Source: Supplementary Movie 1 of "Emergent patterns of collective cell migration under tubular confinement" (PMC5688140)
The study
The authors make straight, hollow, circular microtubes (25–250 µm in diameter, about 1 mm long) in the transparent polymer PDMS, coat the inside with fibronectin, place them in front of a sheet of epithelial cells, and study how the cells organise and move on the inner wall of tubes of different diameters.

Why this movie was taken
It is part of the basic description of cells entering the tubes. The cells are MDCK (dog kidney epithelial line) stably expressing E-cadherin-GFP (green), which marks the cell–cell adhesion protein E-cadherin; no drug treatment is mentioned. Upper panel: 25 µm microtube; lower panel: 100 µm microtube. The dashed lines are not explained but appear to mark the tube walls. The methods describe confocal z-stacks (1–2 µm steps) every 10 min; whether these frames are projections or single planes is not stated. The printed clock runs from 00:00 to 14:00, apparently h:min. Scale bars 20 µm; the two panels have different magnifications.

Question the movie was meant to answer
How do the epithelial cells and their contacts with each other behave over time inside a narrow and a wider tube?

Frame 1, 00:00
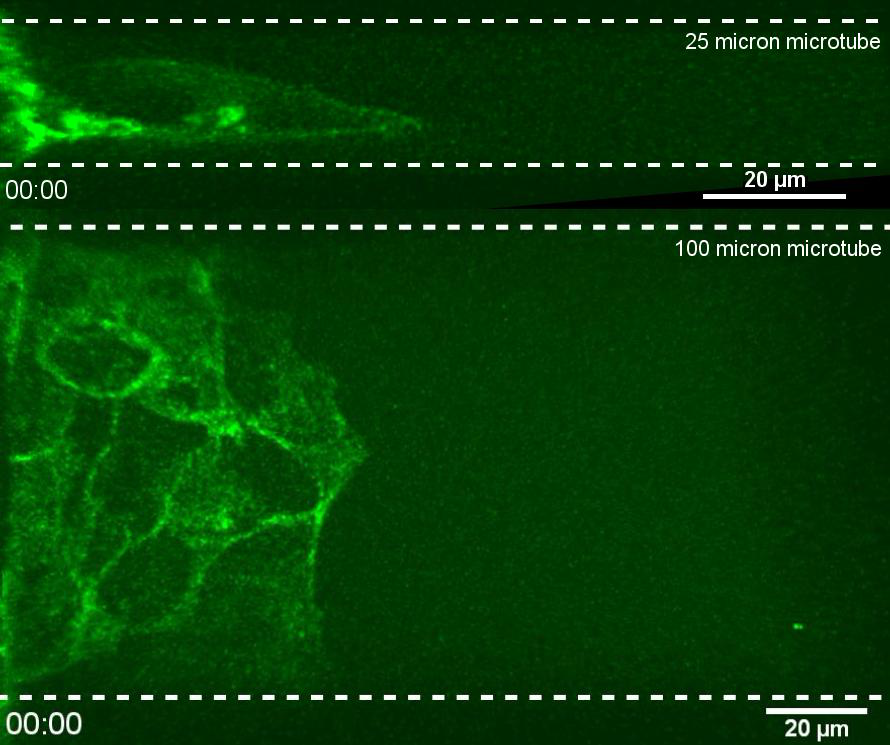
MDCK cells are epithelial cells that crawl on fibronectin while staying joined by E-cadherin, whose extracellular domains bind across neighbouring membranes and whose cytoplasmic tails link through catenins to actin. In flat MDCK sheets, cells at a free edge extend lamellipodia, and the junctions pass pulling forces back to the followers. The tube adds curvature and limits how many cells fit around its wall, so the experiment asks whether cells keep their neighbours and advance together as that room shrinks.

Both groups have already entered and have empty wall ahead. In the 25 µm tube, one cell leads, stretched along the axis and tapering to a tip. Its E-cadherin-GFP is strongest at the rear, where it probably contacts followers, and faint along its free membrane, as expected where no partner cadherin is available. A bright internal patch may be E-cadherin in vesicles or the Golgi.

In the 100 µm tube, a multicellular sheet advances with several cells abreast. Continuous junctions outline broad, polygonal cells and run right up to the front, so the leaders are still attached side to side. One smaller oval cell behind the front has a complete E-cadherin rim; it could be rounding for division or simply compact, and one frame cannot decide.

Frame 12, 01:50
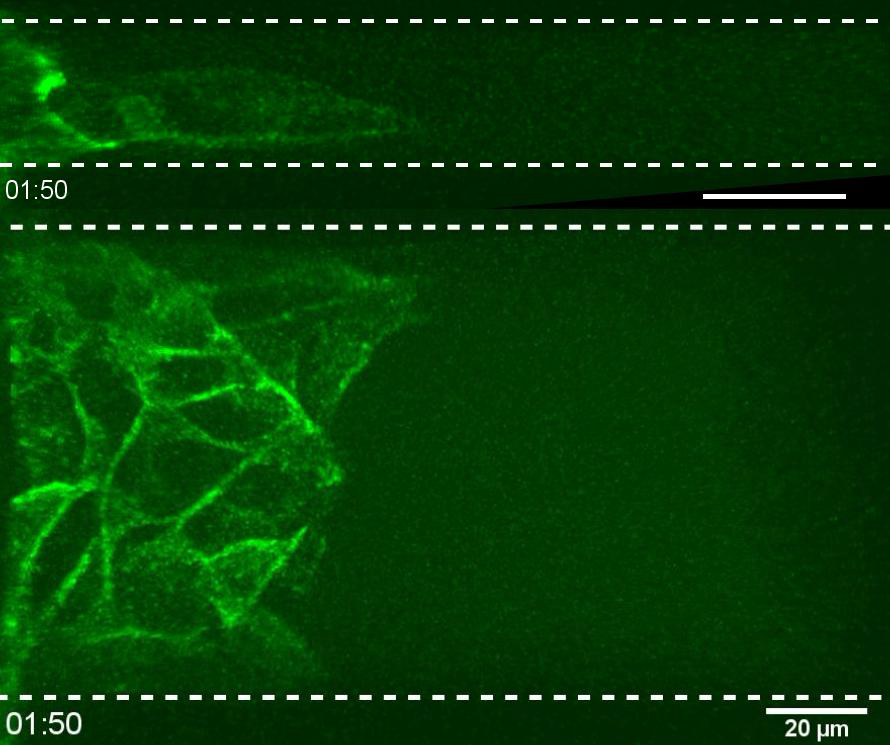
In the wider tube, the cells remodel their contacts more than they advance, and the front moves unevenly. The leaders beside one wall spread some 15–20 µm forward and the central leader slips back slightly. Near the opposite wall, the broad leader instead pulls its spread edge back about 13 µm between 00:50 and 01:10, shrinking to a compact body with a thin trailing point. By 01:30 two compact outlines lie where that single one was, the smaller ringed by E-cadherin, and the edge then recovers its position by 01:50. Rounding and division would fit this order, but loss of traction that uncovers a neighbour is also possible. Behind the front, E-cadherin-GFP sharpens from curved, diffuse borders into long, straighter junctions, probably under actomyosin tension transmitted through catenins, though focus could contribute. The earlier oval cell became polygonal within 20–30 minutes without a visible furrow, which weakens the division reading.

In the narrow tube, the leader makes no net progress, its tip only fluctuating, but a follower closes up: the bright contact along the leader's rear flank moves about 10 µm forward by 00:50, then thins into a line. The leader therefore probably stays anchored. Its internal E-cadherin patch has gone by 00:50, consistent with mobile vesicles or a focus shift.

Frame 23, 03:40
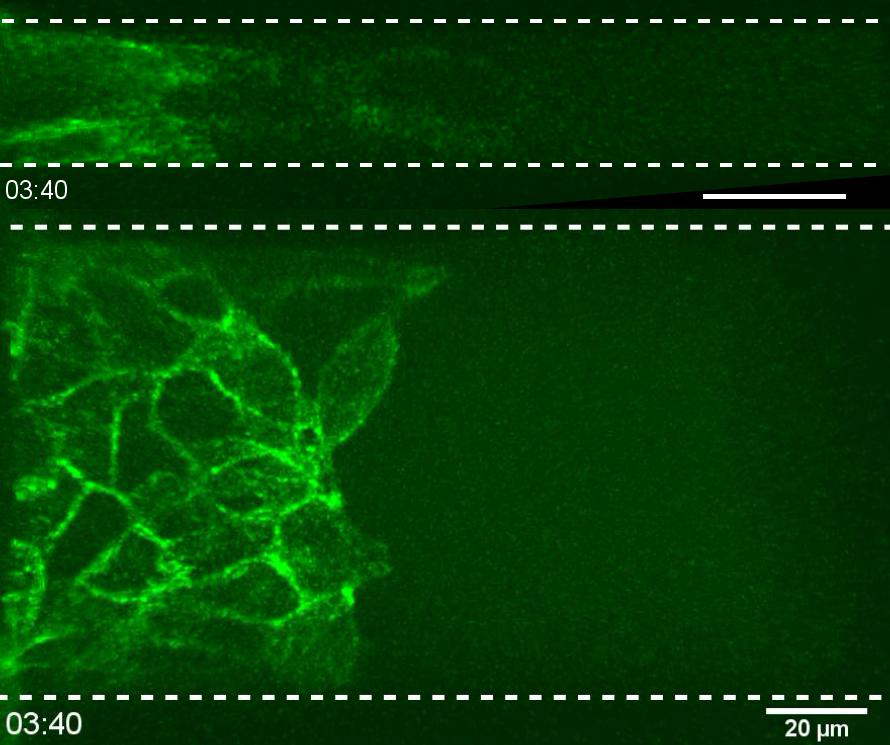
In the narrow tube, the leader moves ahead and appears to lose its anchorage to the followers. The followers close up behind it first, and by 03:00 it has shortened into an oval with a pinched rear contact. By 03:20 it lies about 13 µm farther on, with a dim gap and only faint signal linking it to the followers, while a bright E-cadherin patch travels on with its rear. If forward traction exceeded what the narrow contact could bear, its cadherin bonds would give way. By 03:40 the leader is nearly invisible, probably out of focus, so a link elsewhere on the wall remains possible.

In the wider tube, the sheet stays joined while reshuffling. Its long, straight junctions give way to curved, shorter ones, suggesting that tension is redistributed, and several still converge on one point at the front. A central cell is round at 02:30; ten minutes later smaller, adjoining outlines lie there, compatible with division or rearrangement. The front gains only 2–4 µm in the centre and beside one wall, but about 14 µm on the opposite flank, where a ragged protrusion extends. The broad leader beside the first wall draws in from 03:20 to a compact, leaf-shaped body, still touching the sheet at its base and tied to the wall by a thin strand. Early rounding or lost traction could cause this.

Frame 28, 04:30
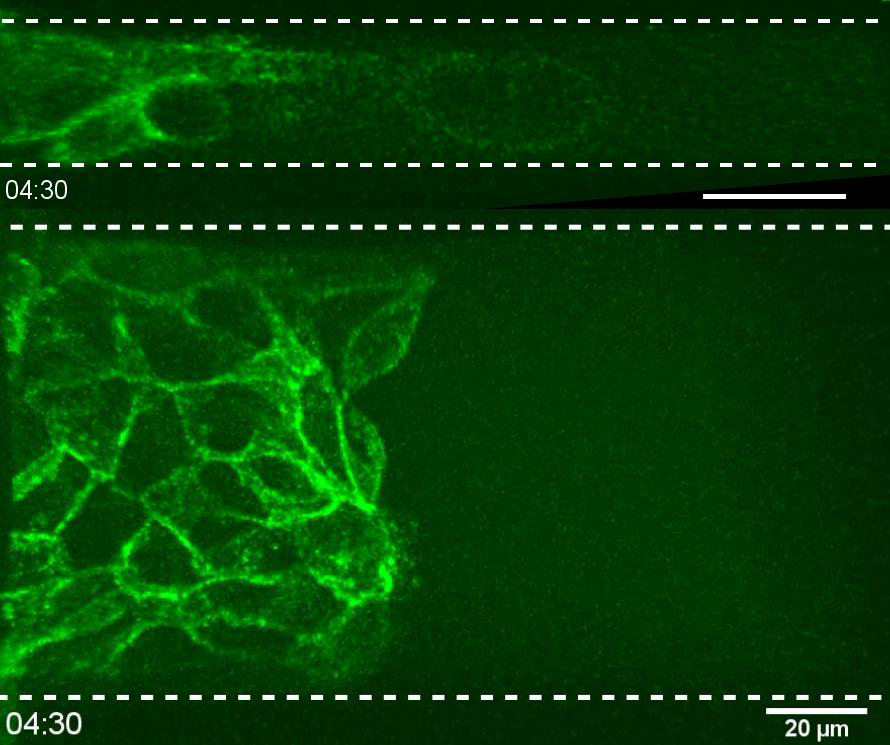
In the narrow tube, the leader remains apart from the followers and keeps crawling. Its faint oval rim returns by 03:50, and its rear moves about 9 µm onward by 04:30 with no bright patch there, which supports loss of a strong cadherin contact rather than loss of the cell. The followers answer the new room: one sends a thin process along the wall almost to the leader's rear by 04:20, but no junction brightens where they might touch. A compact cell behind has strong E-cadherin on its rear face and little ahead, again matching where partners are available.

In the wider tube, the leaf-shaped leader probably divides at the very front. At 03:50 it is a plump body about 15 µm wide, held to the wall by a thin strand like a retraction fibre; at 04:00 a bright new border crosses it, and two smaller outlines fill the space it occupied. Rounding followed by cytokinesis fits best, although a neighbour pushing in cannot be excluded without a chromatin marker. The outline nearer the sheet then spreads into a lens, with a straight, bright junction against the sheet and a faint free edge. The junctions converging behind the central front move forward about 7 µm together, so these cells keep their attachments while advancing.

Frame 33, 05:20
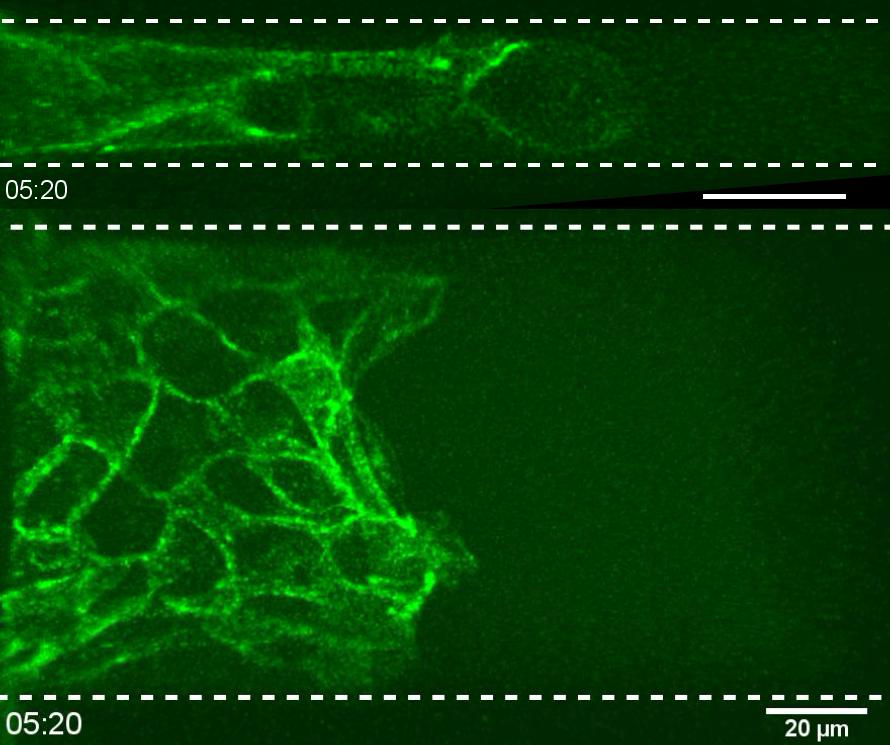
In the narrow tube, the follower catches up with the detached leader and the two apparently re-form an adherens junction. The follower's process along the wall reaches the leader, a small E-cadherin spot appears at the leader's rear at 04:50, and by 05:20 it has grown into a bright contact about 10 µm long, while the process becomes a bright strand. Cadherins pairing across the touching membranes would be retained and clustered there; a contact coming into focus is less likely given this order. The leader's rear moves about 8 µm onward and the compact follower about 11 µm, so the train closes up.

In the wider tube, a leader beside the central meeting point of junctions sends out a ragged, faintly labelled protrusion, probably a lamellipodium, and that meeting point advances 7–8 µm. The lens-shaped cell flattens into a sliver against nearly parallel junctions, probably stretched between neighbouring leaders or squeezed from behind. The sheet remains connected.

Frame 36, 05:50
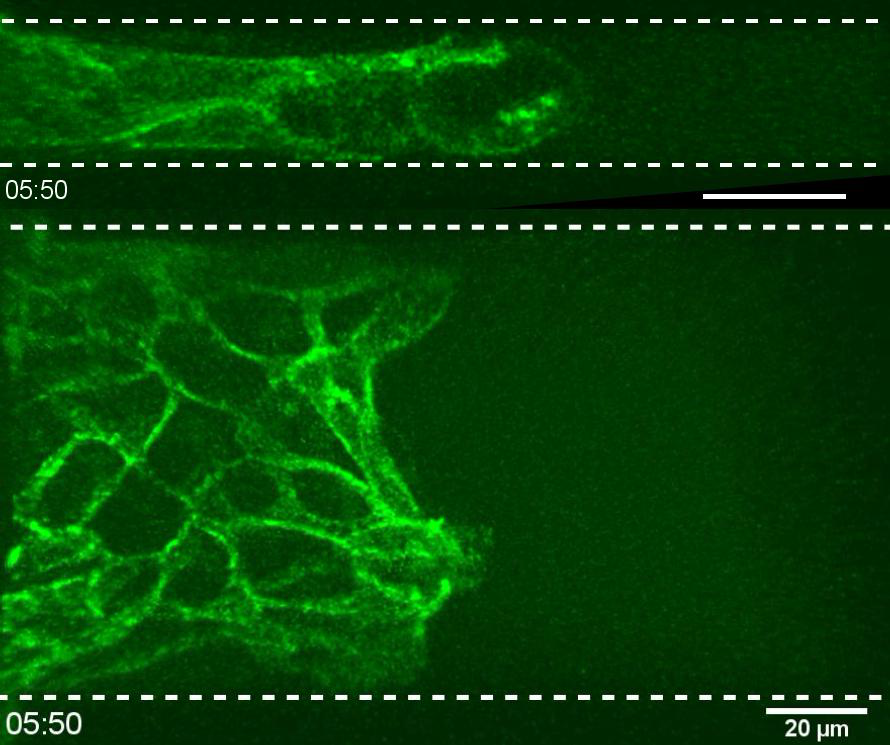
In the narrow tube, the rejoined leader is drawn back toward its followers. Its front recedes about 6 µm and its rear by a similar amount, while the compact follower's rear moves forward several micrometres, so the two cells now abut. Contraction transmitted through the new contact could pull them together, although a loss of forward traction by the leader would also let it recoil. The E-cadherin contact first curves around the leader's rear, then by 05:50 lies along its flank, continuous with the follower's bright strand; this favours true re-adhesion. Inside the leader's front, an E-cadherin patch appears, compacts by 05:40 and then breaks into spots, possibly clustered endosomes or Golgi.

In the wider tube, the central leader and its junctional meeting point advance together about 4–6 µm. Beside it, the parallel junctions of the sliver merge into a diffusely labelled band with a smooth, inward-curving free edge, probably held under tension between the leaders. Behind, an oblique junction between two small cells shortens, consistent with local rearrangement or a focus shift, without breaking the sheet.

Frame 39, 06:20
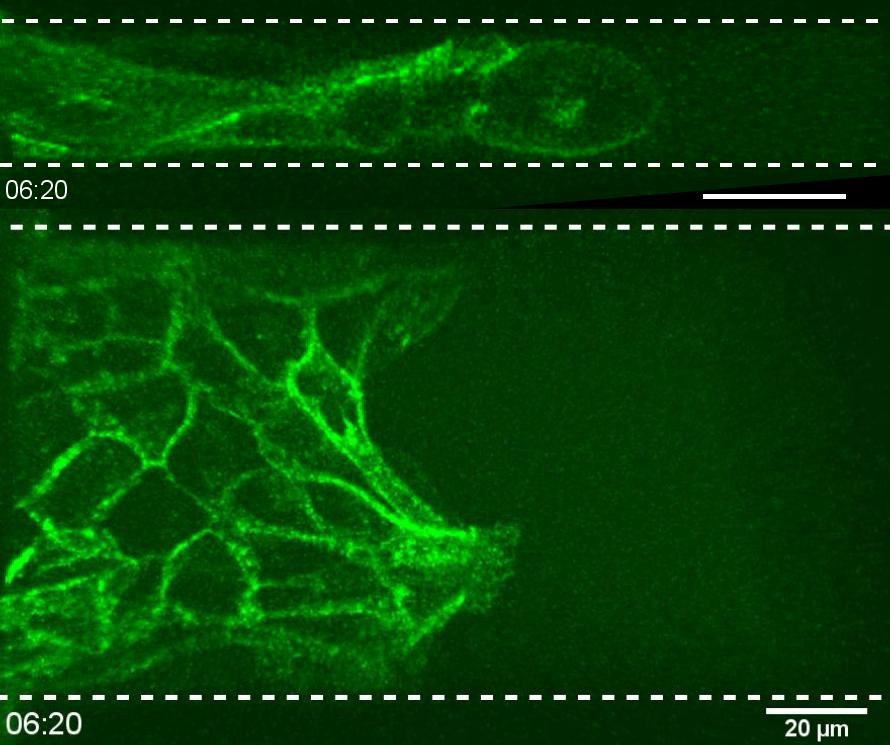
In the narrow tube, the leader resumes crawling and now takes its followers along. Its front advances about 11 µm and its rear about 9 µm, while the rounded outline within the follower behind it moves forward almost as far. The E-cadherin contact moves less, so it slips from the leader's flank to its rear shoulder and a second spot appears at its rear, but the contact survives. The re-formed junction is therefore probably bearing load, and the earlier recoil was temporary. Farther back, the follower bodies thin toward a bright strand, as if drawn out by this pull, although they may also be crawling.

In the wider tube, the central leader extends its lamellipodium about 5 µm and the junctional meeting point follows by about 7 µm, while the leader beside the wall hardly advances. The band between them lengthens from roughly 30 to 38 µm and straightens without tearing, consistent with stretching. At its rear, the small cell's outline reopens, arguing against its junctions having permanently merged.

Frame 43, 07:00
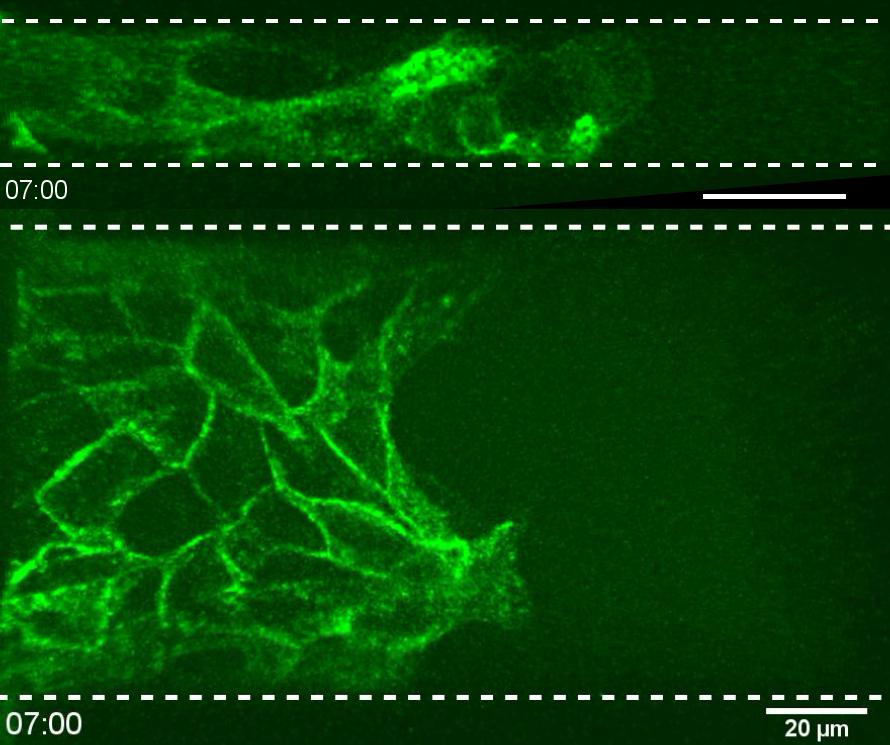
In the narrow tube, the leader stops gaining ground and becomes more compact. Its front fluctuates without net advance while its rear catches up about 4–5 µm, leaving a nearly round cell by 06:50. Its central E-cadherin patch disperses by then. At 07:00 its rim is faint, while a very bright patch lies within its outline near the opposite wall; this may be the same internal compartment regathered, or a contact with a cell under it. Lost traction, entry into mitosis or a focus shift could each explain the rounding and fading. The follower's bright strand thickens into a granular patch about 15 µm long, probably a broadened contact seen face-on or folded membrane, and a smaller bright spot at the leader's rear adjoins a small ring-like outline, probably a further contact.

In the wider tube, the small cell once squeezed into a sliver spreads into a triangle. Its front-facing border moves about 6 µm into the concave gap and the fork of its junctions shifts forward, so it shares in filling the edge between leaders. The central leader gains only about 2–3 µm, and its junctional meeting point holds position. Behind it, several junctions fade or reorient without opening the sheet.

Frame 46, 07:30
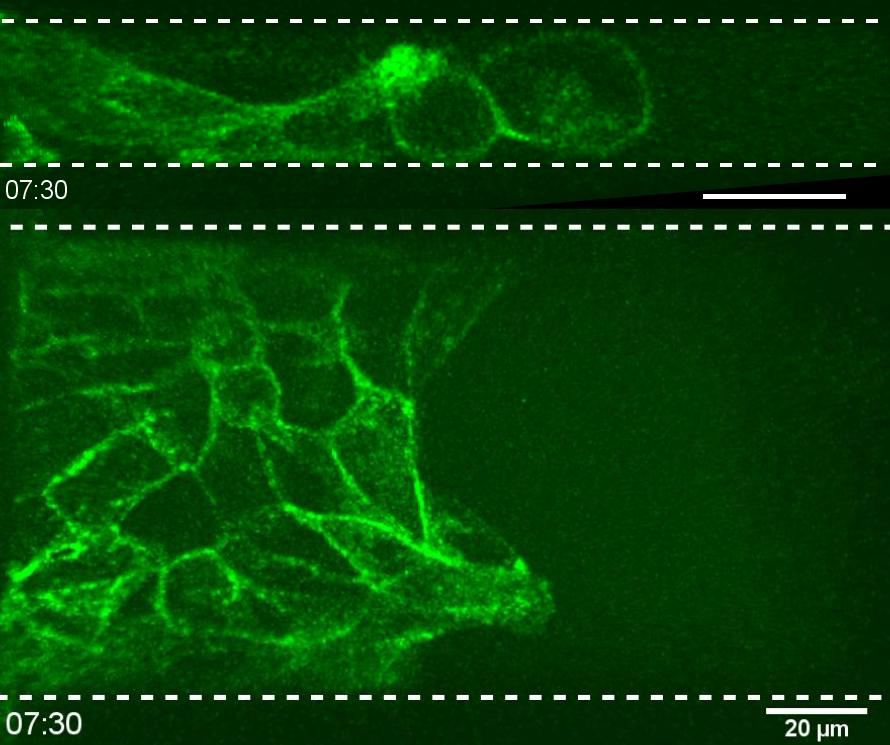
In the wider tube, a cell a few rows behind the front very probably divides without leaving the sheet. Its triangular outline rounds up at 07:10, lengthens at 07:20, and by 07:30 is crossed by a new border separating two outlines each about 12 µm across. This order suits mitotic rounding and cytokinesis, although without a chromatin marker an intruding neighbour remains possible. Ahead, the triangular cell broadens, and its forward border straightens and moves about 4–6 µm. Most of this bright border faces empty wall, so there it is an E-cadherin-rich free edge rather than a resolved cell–cell junction; folded membrane, or a partner too thin to see, could hold the label there, and its straightness suggests tension. Only its end beside the central leader meets a faint sheet of membrane spreading into the concave gap. The central leader gains about 4–5 µm while tapering.

In the narrow tube, the leader holds position, but its rim becomes clear again and its internal E-cadherin patch lies deeper in the cell, with no furrow or size loss, weakening the mitosis reading. The follower behind rounds into a complete outline of about 15 µm, and their separate bright spots give way to one continuous junction, consistent with a broadened contact. The granular patch compacts from 15 to about 10 µm, still attached to the rear strand.

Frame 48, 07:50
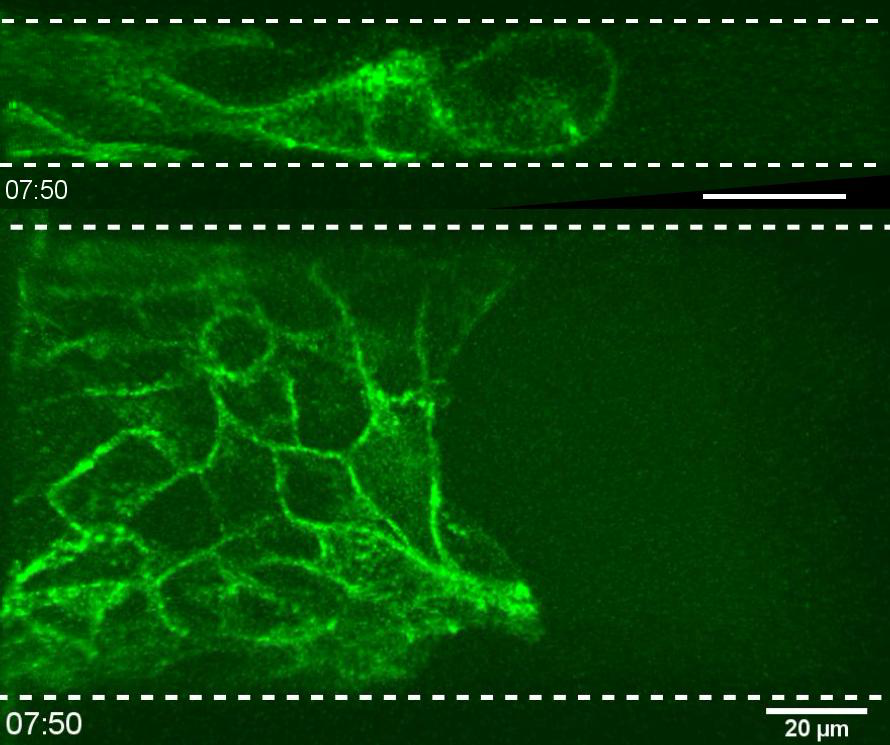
In the narrow tube, the leader is pulled or pushed back again, this time against its follower. Its front recedes about 4–5 µm and its rear about 6–7 µm, while the follower's round outline narrows from about 15 to 9 µm. Their smooth junction becomes granular but persists. Contraction through the contact, or lost forward traction and recoil, could produce this; the leader evidently does not keep a stable grip. The compact E-cadherin patch spreads along the strand, suggesting that the contact is being remodelled as the bodies are squeezed together.

In the wider tube, the two outlines behind the front remain separate, as expected after cytokinesis, but behave differently. One is a round ring about 14 µm across, while the other widens and becomes angular, apparently reintegrating. A separate cell rounding for mitosis could also explain the ring. The central leader narrows and retracts about 2 µm, whereas the triangular cell's E-cadherin-rich front edge, still facing mostly empty wall, advances about 3–4 µm, so neighbours share the advance without breaking contact.

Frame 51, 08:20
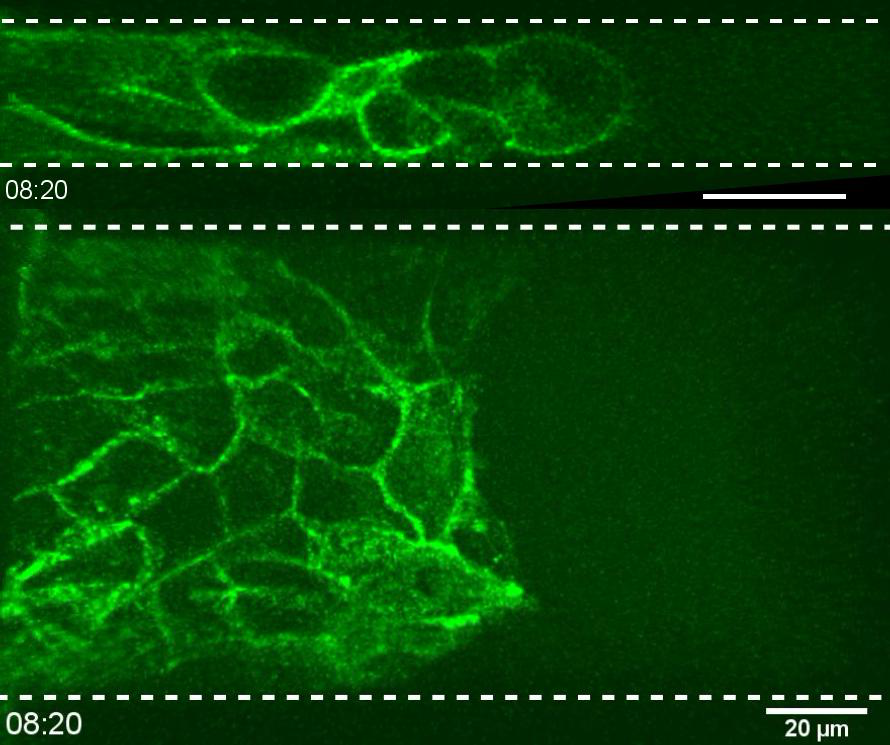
In the wider tube, the cell filling the gap between leaders now drives most of the advance. The straight, E-cadherin-rich band along its front breaks at 08:10, leaving only the end beside the central leader, and diffusely labelled membrane pushes out through the opening, probably a lamellipodium. By 08:20 a curved border lies about 7 µm farther on, so the band may have been restraining the cell, or was simply remodelled as it spread. Its rear junctions follow by 6–7 µm, and its pointed base broadens against the central leader, which widens while its tip retracts about 3 µm. The round ring behind becomes angular with no new border across it, favouring a daughter respreading over a separate mitosis.

In the narrow tube, the leader and follower slide alongside each other rather than simply abutting. An arched E-cadherin border appears ahead of the follower at 08:00 and becomes a slanting contact under the leader's rear, perhaps the follower wedging forward; the notch opposite also leaves early cleavage possible. The leader's front gains only about 2 µm. Behind, a follower rounds into an oval about 19 µm long, joined to the leading cells by the persistent, elongating bright contact.

